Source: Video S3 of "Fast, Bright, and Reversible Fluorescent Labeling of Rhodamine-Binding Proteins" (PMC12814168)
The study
The authors engineer small protein tags (Rho-tag, SiR-tag) that reversibly bind unsubstituted rhodamine or silicon rhodamine dyes, and test them in cultured cells, C. elegans embryos and zebrafish larvae.

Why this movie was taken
It tests the tag in a living animal. The worms carry Rho-tag on endogenous PGL-3, a scaffold protein of P granules, which are condensates of the germline. L4 worms were grown overnight with bacteria and the dye JF549 (10 µM); embryos were then extracted and imaged live by spinning-disc confocal microscopy. One embryo is shown in a single panel, in inverted grey: darker means more JF549 signal, hence more labelled PGL-3. The dashed line is the eggshell. The matching figure uses maximum projections of 38 planes 0.8 µm apart; the movie is probably the same. The printed clock runs from 0 to 196 min over 50 frames, so about 4 min per frame if evenly spaced. The scale bar is probably 10 µm, as in that figure.

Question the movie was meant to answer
Where is labelled PGL-3 in the embryo, and does its distribution change during development?

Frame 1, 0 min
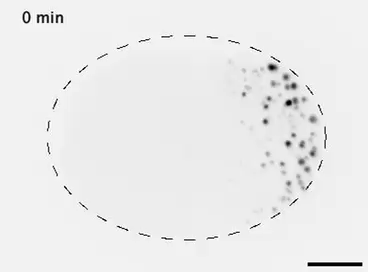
The subject is a very early *C. elegans* embryo that has already broken symmetry and holds its germline condensates at one end. Labelled PGL-3 sits in dozens of discrete granules within roughly the last third of the egg, and the rest is nearly blank. P granules mark the posterior in early embryos, so that end is almost certainly posterior. The egg is about 50 µm long if the bar is 10 µm, as expected for this species.

PGL-3 forms the liquid-like core of P granules, which carry maternal RNA and protein. From other work, PAR polarity sets up a MEX-5 gradient, high in the anterior, that favours granule dissolution there, while PGL-3 condenses with MEG-3/MEG-4 in the posterior. Asymmetric divisions then pass granules down the germline, P0 to P4, and P4 makes the germ cell precursors Z2 and Z3.

The granules vary in size and brightness, with smaller, fainter ones toward the middle of the egg, perhaps dissolving or newly formed. Membranes are unlabelled, so this could be a polarized zygote or a two-cell embryo with granules in P1. The broad scatter does not decide between them, because in other work P1 also clears granules from its anterior side before dividing (PMC4296509). The mother was fed the dye, so the embryo probably inherited it. The movie tests whether this reversible tag can follow PGL-3 through development.

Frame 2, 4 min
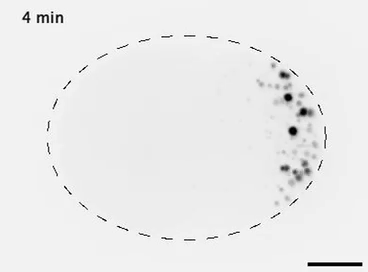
The embryo is tightening its germline pool: PGL-3 is leaving the central edge of the granule zone and concentrating in fewer, larger condensates near the posterior cortex. The mid-sized granules nearest the middle of the egg are gone, with only faint specks left there, while three or so granules are now clearly bigger and darker than any at the start.

Two processes probably contribute. Granules on the MEX-5-rich side dissolve and their PGL-3 recondenses further back, and posterior droplets meet and fuse, as the touching pairs hint. Cytoplasmic flow may also carry some granules backward. Four minutes is too long to follow individual granules, so the shares are unclear, and touching pairs may only overlap in projection.

The growth of some granules, with about a fifth more PGL-3 signal overall, argues against simple bleaching or dye loss. The shrinking zone leaves little PGL-3 for a somatic daughter, but it does not give the stage: a zygote would do this before making AB, and P1 would do it before making EMS.

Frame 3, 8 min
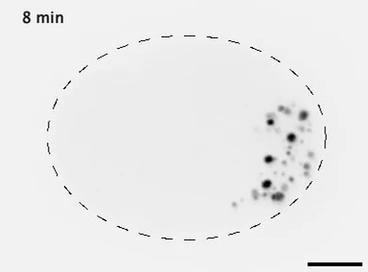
The embryo has moved its germline granules as a group, shifting the whole PGL-3 pool to one side of the posterior. One flank of the posterior cortex, lined with granules four minutes ago, is now empty, while the opposite flank has gained granules, including a faint one stretching toward the middle. Four condensates remain large and dark, so PGL-3 was probably relocated rather than dissolved on the emptied side and rebuilt on the other.

A shared shift of several micrometres suggests moving cytoplasm or cortex. Spindle rocking or cortical rotation around the first division could do this, and so could P1 preparing to divide; without membrane or DNA labels I cannot choose. The larger granules now lie further from the posterior pole, so the earlier idea of steady concentration at the posterior cortex was too simple.

The anterior stays nearly blank, so germline polarity survives the movement. Broader, lobed condensates on the occupied flank may be fusing or merely overlapping.

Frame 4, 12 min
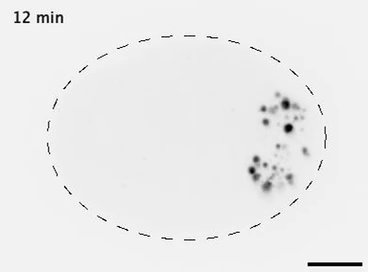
The embryo is regrouping its germline granules into two clusters, one on each flank of the posterior, with few granules between them. The flank emptied by 8 min has regained some ground and the other has drawn back from the cortex, so the lopsided shift I noted was at least partly transient. That favours back-and-forth movement, such as spindle rocking, or rounding of the cell, over lasting relocation.

The gap is widest on the side facing the middle of the egg. A nucleus or spindle there could exclude the granules, but DNA and microtubules are unlabelled, so zygote and P1 both remain possible.

PGL-3 is also less concentrated in a few dominant droplets: two or three are very dark now, against four before, with several mid-sized ones along one cluster's edge. Some may be shedding PGL-3 or splitting, though individual identities are lost over four minutes. The anterior remains nearly blank, so polarity holds.

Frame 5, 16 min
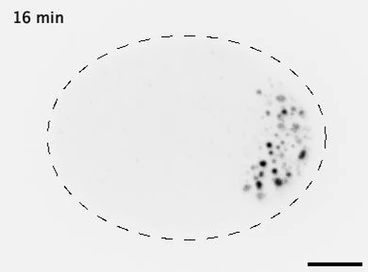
The embryo has redistributed its PGL-3 into more, mostly smaller condensates that form one band across the posterior. The gap between the two flank clusters has filled, and the two very large droplets on one flank have given way to mid-sized and pale ones. The darkest granules now lie mostly on the other flank, along the side facing the middle of the egg and near the cortex.

Mixing flows probably contributed, since material crossed a gap of several micrometres. Splitting or partial dissolution with new condensation could explain the smaller droplets; in other work, the kinase MBK-2 promotes P granule disassembly in mitosis and PP2A opposes it. Granules moving during the z-stack could also blur into pale patches.

If a nucleus or spindle kept the gap open at 12 min, it has since moved or broken down, so the gap was transient. A few barely visible specks dot the anterior, perhaps tiny PGL-3 condensates or noise, but posterior enrichment remains strong. The cell stage is still undetermined.

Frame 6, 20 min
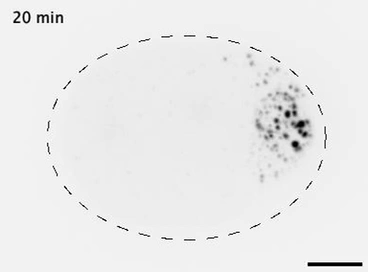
The embryo has gathered its largest germline condensates near the posterior pole, while many small PGL-3 granules form a rounded cluster about 10 µm across. The dark droplets that lined one flank at 16 min are gone from there, and several now sit close together nearest the pole. Both transport and droplet fusion could contribute, but identities are lost between frames.

Small granules trace a curved edge on the side facing the middle of the egg. They may outline a nucleus or a smaller germline cell, though neither is labelled. Faint granules also trail along both flanks, reaching toward mid-egg on one side. They could be dissolving, newly condensed, or left in a neighbouring somatic cell.

The many small granules suggest renewed condensation or fragmentation, so size is becoming more uneven. The return of large droplets weakens my 16-min suggestion of general disassembly; the pale patches then may have been motion blur. Polarity persists.

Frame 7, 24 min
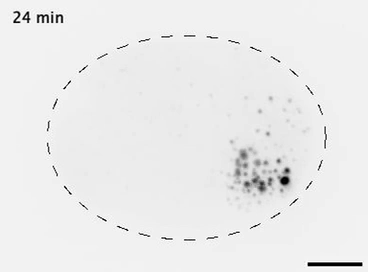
The embryo has moved nearly all its germline granules off the posterior pole onto one flank, about 10 µm in four minutes, leaving only sparse, pale PGL-3 granules near the pole and on the opposite side. This could be an asymmetric division, with the dense pool in the new germline cell and the pale granules in its somatic sister. Known divisions would fit P2 producing P3 on the ventral side and C toward the dorsal posterior. Without membrane or DNA labels, though, a large shift or rotation of one undivided cell remains possible.

PGL-3 is now less evenly shared among large droplets: one very dark, round condensate stands out, while most others are mid-sized or pale. Some of the dark droplets clustered at 20 min probably fused into it. The pale, fuzzy ones may be dissolving, as stray granules do in somatic sisters and during mitosis, or may be blurred by movement.

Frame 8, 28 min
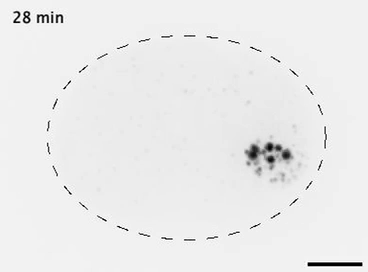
The embryo has consolidated its germline PGL-3 into about half a dozen large condensates, while most of the small and pale granules have disappeared. The pool shrinks from roughly 12 µm across to about 9 µm, and it sits farther from the flank cortex. Droplet fusion and dissolution of small granules, with PGL-3 recondensing on large ones, probably both contribute. The single dominant droplet of 24 min now has several peers, so PGL-3 did not simply keep feeding it.

The sparse granules on the opposite flank have almost all vanished. This supports clearance from a somatic sister after asymmetric division, though inward transport could also remove them, and no cell boundary is labelled.

The large condensates form a loose arc with smaller granules on its flank side. They may be gathering around a nucleus, as P granules do in later P cells in other work, but this arrangement alone cannot show attachment.

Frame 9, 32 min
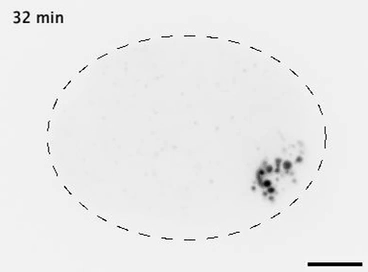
The germline granules now appear to wrap around something unlabelled, probably the nucleus of the germline cell. PGL-3 condensates form a hooked arc around a nearly clear space about 5 µm across that opens toward the flank cortex, and the small granules that lay on that side are mostly gone. One condensate is drawn out into a crescent along the inner bend, as a liquid droplet might be when it wets a curved nuclear envelope. The arc could instead follow a cell boundary or a spindle, and the crescent could be several merged or moving droplets.

The whole pool has shifted about 4 µm back toward the flank, so its inward move by 28 min was transient. PGL-3 is also less evenly shared: two condensates stay very dark while others look paler, so the earlier consolidation was not steady. A few pale granules reappear toward the posterior pole, which weakens my inference that a somatic sister had cleared them, though they may belong to the same germline cell.

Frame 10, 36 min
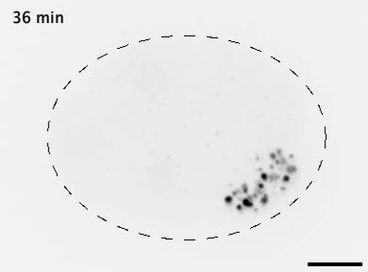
The germline pool has spread along the flank, and its most PGL-3-rich condensates now lie mainly at the end farther from the posterior pole. The pool stretches obliquely over about 16 µm, with its leading end about 5 µm farther toward the middle of the egg, while paler granules dominate near the pole. This could be an asymmetric division beginning, with PGL-3 favouring the future germline daughter. In other work, P2 and P3 reverse polarity and place that daughter ventrally or anteriorly, which would fit either cell. Flow or cell rotation could also sort the granules this way, since no boundary is visible.

The hooked arc has broken up, so the wrapping at 32 min was transient. A nuclear envelope that has since broken down could explain this, but so could movement. More mid-sized and pale granules are resolved now, so this is not simple consolidation. Two very faint hazy patches in the anterior are probably background or slight diffuse signal in somatic cells, not granules.

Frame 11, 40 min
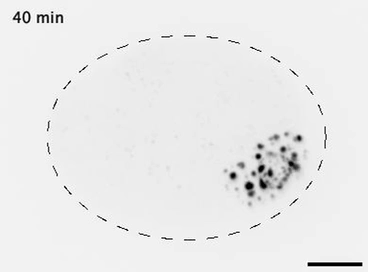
The germline cell now has small PGL-3 granules lining the curved edge of a paler space about 6 µm across, most continuously on its posterior and flank-facing side. A nucleus is the likeliest occupant, which revives the wrapping idea from 32 min. In other work, P granules increasingly attach to the nuclear envelope as the germline lineage advances. Larger droplets still lie outside the ring toward mid-egg, and a few at its edge are stretched or teardrop-shaped, perhaps wetting the envelope, fusing or deforming in flow. DNA and membranes are unlabelled, so attachment remains a guess.

The pool has broadened and moved about 3–4 µm away from the flank cortex without separating into two. My suggestion at 36 min that division was beginning therefore gains no support. Dark granules have also returned near the posterior pole, so the strong sorting of PGL-3 was transient, although the largest droplets remain on the mid-egg side. Several pale, fuzzy patches have given way to crisp granules, and the total PGL-3 signal in condensates rises about 1.5-fold. That favours renewed condensation from a dilute pool, as after mitosis, over less motion blur alone.

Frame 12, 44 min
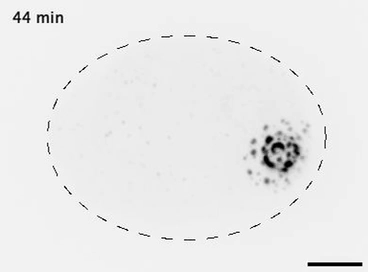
The germline cell has gathered most of its PGL-3 around what is very probably its nucleus. The darkest condensates form a nearly closed ring about 7 µm across, and several are elongated along its curve, as expected of droplets wetting a nuclear envelope. A strongly curved condensate inside the outline probably lies on the upper or lower nuclear surface, seen through the projection; it could instead bend around a centrosome or be several fused droplets.

The large droplets that lay toward mid-egg at 40 min are gone, leaving only pale granules 2–3 µm outside the ring. They were probably carried inward and captured, though dissolution with recondensation at the nucleus could contribute. The pool has also become compact and moved 3–4 µm farther from the flank cortex.

This greatly strengthens the nuclear interpretation, although DNA remains unlabelled. In other work, P granules begin to associate with nuclear pores in P3 and are fully perinuclear by P4 (PMC7900827, PMC9686995). So prominent a ring therefore fits P3 better than P2, and agrees with reading the 24-min shift as P2 dividing into P3 and C.

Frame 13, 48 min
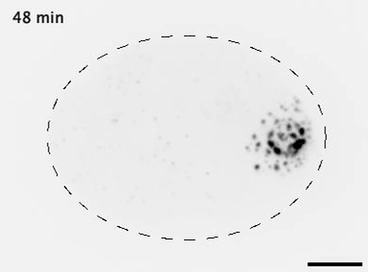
The germline cell keeps its PGL-3 around the probable nucleus, but unevenly: the nearly closed ring has opened into a broken arc, with most PGL-3 in two groups on opposite sides. A pair of dark droplets sits on the mid-egg side and a large, lobed condensate faces the posterior pole. The strongly curved condensate inside the ring has given way to a pale remnant.

Droplets sliding along the nuclear envelope and fusing could build the lobed mass, and nuclear rotation could carry several together. Partial release as the cell nears mitosis would also thin the ring, and hazy PGL-3 beside the mass could be small, dissolving or moving droplets. No DNA or envelope marker separates these options.

The pool has moved about 2 µm toward the pole and one flank, and the outlying granules shifted with it, which suggests that the whole cell or its cytoplasm moved. Those granules persist, so capture by the nucleus is incomplete. Nothing yet shows PGL-3 separating into two daughters.

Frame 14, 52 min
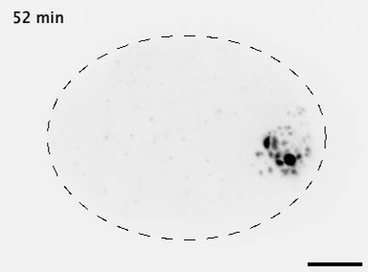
The germline cell has packed much of its PGL-3 into two large condensates, and the perinuclear ring has largely come apart. One is nearly round and about 2.2 µm across, the largest droplet so far. The lobed mass at 48 min has probably rounded up after fusing with neighbours, as surface tension would drive in a liquid that is no longer spread along an envelope. Many of the mid-sized granules are gone, consistent with fusion or dissolution feeding the large droplets.

The other condensate, on the mid-egg side, is a half-disc whose flat face lies beside a paler parallel band. It may be pressed against a nuclear envelope or membrane, or split by a boundary, but movement during the z-stack could also create so straight an edge.

Loss of the ring fits release from the nucleus near mitosis, though rotation could also hide it. The two large condensates lie only about 5 µm apart, and pale granules persist around them and toward the opposite flank, so division is not yet shown.

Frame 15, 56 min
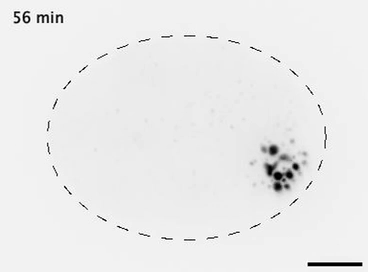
The germline cell has redistributed PGL-3 from two dominant condensates into about six dark, mostly rounded ones. Several form a loose ring with a pale, flattened condensate around a clear space 4–5 µm across. A nucleus re-forming after division could explain this and fit the ring's loss at 52 min, but the ring is smaller and patchier than at 44 min and could be chance packing. A Y-shaped condensate on the mid-egg side sends one arm along the space, so it may be wetting a surface or fusing with neighbours.

The 2.2 µm droplet has no equal now. It may have split or shed PGL-3, or it may have been several droplets overlapping in projection. The straight-edged half-disc has also gone, which favours movement during the z-stack over a membrane.

The pool has moved about 3 µm toward one flank, and most pale granules on the other side have vanished. If the cell is P3, its division into P4 and D, with those granules left to dissolve in D, would fit. Transport of one undivided cell would too.

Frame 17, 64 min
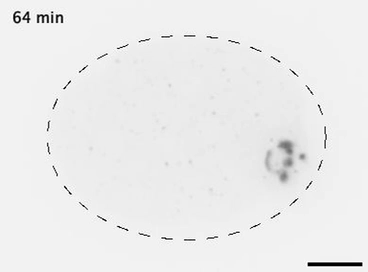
The germline cell now appears to have PGL-3 spread over its probable nucleus. A thin crescent about 4 µm long curves along the mid-egg side of a clear space, with four or so lumpy condensates along the posterior side, as liquid droplets wetting a nuclear envelope might look. The loose ring at 56 min was therefore probably more than chance packing, though no envelope is labelled.

The dark, round droplets changed first: by 60 min about five paler, mostly elongated condensates had replaced them, most small granules had vanished, and the condensed PGL-3 signal had fallen by more than half. The crescent appeared only by 64 min. So abrupt a drop is not gradual bleaching, and because the egg's background and the faint somatic specks did not dim with it, a lower exposure is unlikely. PGL-3 partly dissolving and being shared out as P3 divides into P4 and D would fit best, and thinning over the nucleus could lower the projected signal further. No second germline pool is visible, and a depth change of this one cell remains possible. Faint specks persist across the somatic region, possibly PGL-3 remnants or noise.

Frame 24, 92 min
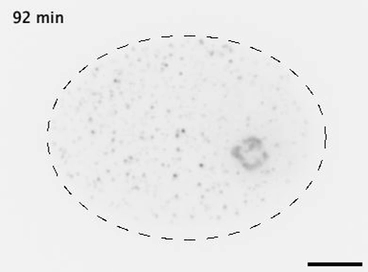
The germline cell has spread its PGL-3 almost evenly around its probable nucleus, while somatic cells have gained many small labelled puncta. At 68 min one very dark, round condensate and several beads still sat around the ring, but this was brief: the pool's total signal barely recovered, and by 92 min it was about half its 64-min level. By 80 min flatter patches had replaced the droplets, and now a pale, lumpy ring about 6.5 µm across remains. Wetting of the envelope would explain the shape, and would itself lower a projected signal; dissolution or loss of PGL-3 probably adds to it. A single ring is visible in nearly every timepoint, with no second pool, which favours the slow-cycling P4.

The puncta multiply steadily from about 68 min, from roughly ten at 60–64 min to about a hundred now, and they darken, more densely toward the anterior. In other work, SEPA-1 bridges PGL-3 to the autophagy machinery and helps remove PGL-1 and PGL-3 from somatic blastomeres (PMC6534287), so these are probably such aggregates; dye in lysosomes is an alternative.

The ring has also moved about 6 µm inward since 64 min, mostly after 72 min, perhaps carried by gastrulation movements.

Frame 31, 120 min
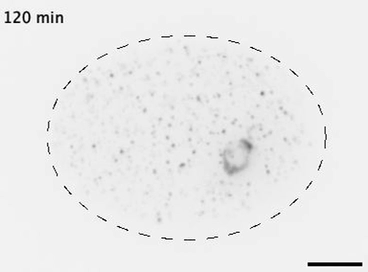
The germline cell has pulled its PGL-3 from a fairly even perinuclear coat into two dense caps at opposite ends of the probable nucleus. The ring was smoothest around 92–100 min, then gained a cap on one side by 104 min and was open on its posterior side at 112–116 min. Its PGL-3 signal was weakest at about 112 min and has since risen about 1.5-fold, so the caps are not just a redistribution seen at constant signal; denser packing, recondensation or new PGL-3 could each add to it. By 120 min the ring has narrowed to about 5 by 6.5 µm and moved roughly 2 µm toward mid-egg, mostly in the last four minutes. This could be P4 preparing to divide into Z2 and Z3, but neighbours squeezing or rotating the cell would look similar, and I see only one ring. A faint hook beyond the darkest cap may be PGL-3 leaving the envelope, or merely aligned puncta.

The somatic puncta now also populate the posterior and surround the germline cell, so the anterior bias I noted at 92 min has faded. Posterior somatic cells may form PGL-3 aggregates later, or cells carrying them may have moved. If autophagy is removing them, no net clearance shows yet: the count has levelled off at about 120–130.

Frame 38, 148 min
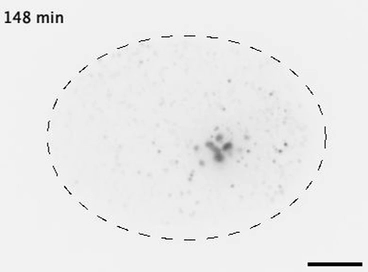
The germline cell has lost its perinuclear PGL-3 coat and now holds a tight cluster of lumpy condensates, while somatic cells have cleared most of their puncta. The two caps did not lead directly to division: the ring opened into a cup by 128 min, was nearly whole again with bead-like droplets at 136–140 min, then split into two opposing groups and closed up by 148 min, leaving no clear space. P4 entering mitosis, with the envelope breaking down and PGL-3 drawing into droplets, would explain this; a rotated nucleus or overlapping Z2 and Z3 would look similar, and two daughters are not resolved.

The somatic puncta start to decline after about 124 min and drop by more than half by 148 min. The anterior, where they were densest early, empties first, while the most posterior puncta are still increasing until about 136 min, so the remnants are mainly posterior. This shows the net loss missing at 120 min and fits autophagy of PGL-3 aggregates running earlier in anterior cells. Because the germline signal rises rather than falls over the same period, bleaching alone is unlikely, though dissolution remains possible.

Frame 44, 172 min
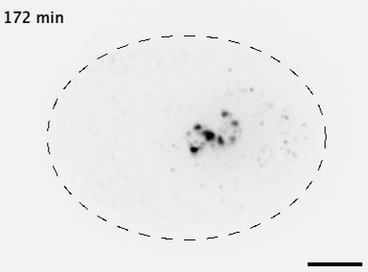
The germline cell has very probably divided: P4 has given way to two daughters, Z2 and Z3, each inheriting PGL-3. The tight cluster became two groups about 5 µm apart, centre to centre, by 152 min, fast enough for anaphase, which supports the mitosis reading at 148 min and the P4 identity. Without DNA or membrane labels, two overlapping daughters rotating into view remain an alternative.

Small PGL-3 granules then outline two adjacent rings, clearest from 164 min, as expected if P granules dock on re-formed nuclei. The large condensates facing each other close from about 4.5 to 2 µm, yet the two groups as a whole stay about 5 µm apart, so condensates have probably gathered at the sides where the daughters meet without the cells drawing together.

The germline PGL-3 signal roughly doubles between 156 and 172 min, and the more anterior daughter carries more of it throughout, about 2.3-fold at 152 min and 1.6-fold at 172 min. Droplet fusion and recondensation after mitosis could explain the darkening; unequal inheritance or a change in depth could explain the difference. Somatic puncta keep fading meanwhile, which argues against a general signal gain. Few remain, mainly posteriorly, so labelled PGL-3 is increasingly restricted to the germline pair.

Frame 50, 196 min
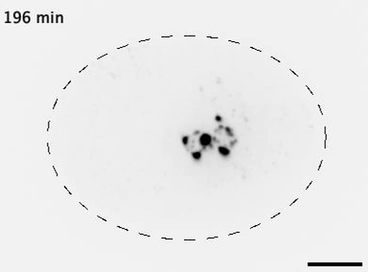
The germline pair, very probably Z2 and Z3, is coarsening its PGL-3 into a few large condensates while somatic cells finish losing theirs. In the more anterior ring, an irregular mass facing its sister becomes an oval and then, by 196 min, a nearly round droplet about 2.2 µm across, as a liquid condensate might. Two smaller condensates on that ring also grow. The posterior ring lags until two neighbouring condensates at 192 min give way to one larger one at 196 min, probably by fusion. The two rings' PGL-3 signals have also drawn closer, from about 1.6-fold in favour of the anterior one at 172 min to about 1.3-fold at 192 min, although the darkest droplets saturate the display and hide some of the difference. Small granules still outline both rings, so the probable nuclei keep much of their PGL-3 coat. Recondensation or new PGL-3 could add to the darkening.

The rings stay adjacent with no further division. In other work Z2 and Z3 do not divide again until the hatched larva feeds (PMC8294487), but 44 min is too short to show that arrest here. Posterior somatic puncta fade mostly by 188 min, leaving only faint traces, which fits autophagy or dissolution. Labelled PGL-3 has thus gone from scattered posterior granules to a perinuclear pool and finally to two germline cells, with transient somatic puncta along the way.

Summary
PGL-3 forms liquid-like P-granule condensates. In other work, embryo polarity and asymmetric divisions keep them in the germline lineage. Here the embryo began with dozens of granules across its posterior third (0 min). It gathered them toward the posterior pole by 20 min and moved them to one flank by 24 min, probably as P2 divided into P3 and C, though the stages stayed uncertain without membrane or DNA labels. PGL-3 outlined a probable nucleus intermittently from 32–40 min, most clearly at 44 min, as reported for P3 (PMC7900827). Its condensed signal then fell by more than half between 56 and 60 min, perhaps as P3 divided into P4 and D. A smoother, paler ring followed by 92–100 min in what was very probably P4. This cell moved inward, mainly after 72 min. Somatic puncta multiplied from about 68 min, peaked around 116–124 min and then declined. The ring closed into a tight cluster by 148 min, and two groups about 5 µm apart appeared by 152 min, probably as P4 divided into Z2 and Z3. Two adjacent rings followed, and their PGL-3 coarsened into large droplets by 196 min.

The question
The movie answers this clearly for distribution, and partly for cell identity. Labelled PGL-3 starts in scattered posterior granules (0 min), becomes confined to a smaller pool (20–40 min), and collects around one probable nucleus (44 and 64–120 min). It ends mainly in two neighbouring rings with large condensates (164–196 min). Small somatic puncta appear and largely vanish along the way. Its distribution therefore does change, from broad posterior to perinuclear to a germline pair. Cell names, divisions and nuclear attachment are inferred from position and timing. One embryo, with no untagged control shown, cannot prove that every punctum is PGL-3.

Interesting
First, somatic puncta rose from roughly ten at 60–64 min to over a hundred by 116 min, then fell by more than half by 148 min. The anterior emptied first, while the most posterior puncta still increased until about 136 min. This could be autophagy of inherited PGL-3; I am moderately confident, since dye in lysosomes would look similar. Imaging untagged, dye-fed embryos and sepa-1 or autophagy mutants would test it.

Second, the germline signal dropped by more than half within four minutes at 56–60 min, while the egg's background and somatic specks did not dim. One dark droplet at 68 min was brief; the signal kept falling to a low near 112 min and then rose about fivefold by 196 min, mostly after the probable P4 division. Division, partial dissolution, spreading on the nuclear envelope and later recondensation or new PGL-3 could all contribute. A maximum projection under-reports thinly spread protein, and dark droplets saturate the display, so these are not protein amounts. Summed z-stack intensity with nuclear-pore and histone markers would test it.

Third, the probable P4 daughters started unequal, with about 2.3 times more PGL-3 signal in the more anterior one at 152 min, but by 192 min the ratio was about 1.3, and the largest droplet lay where the two rings meet. Unequal inheritance with later catch-up, different fusion rates or a change in depth could explain this. The coarsening is clear, but the asymmetry may be particular to this embryo. Membrane labelling, per-cell totals across many embryos, and photobleaching of single droplets would separate these options.

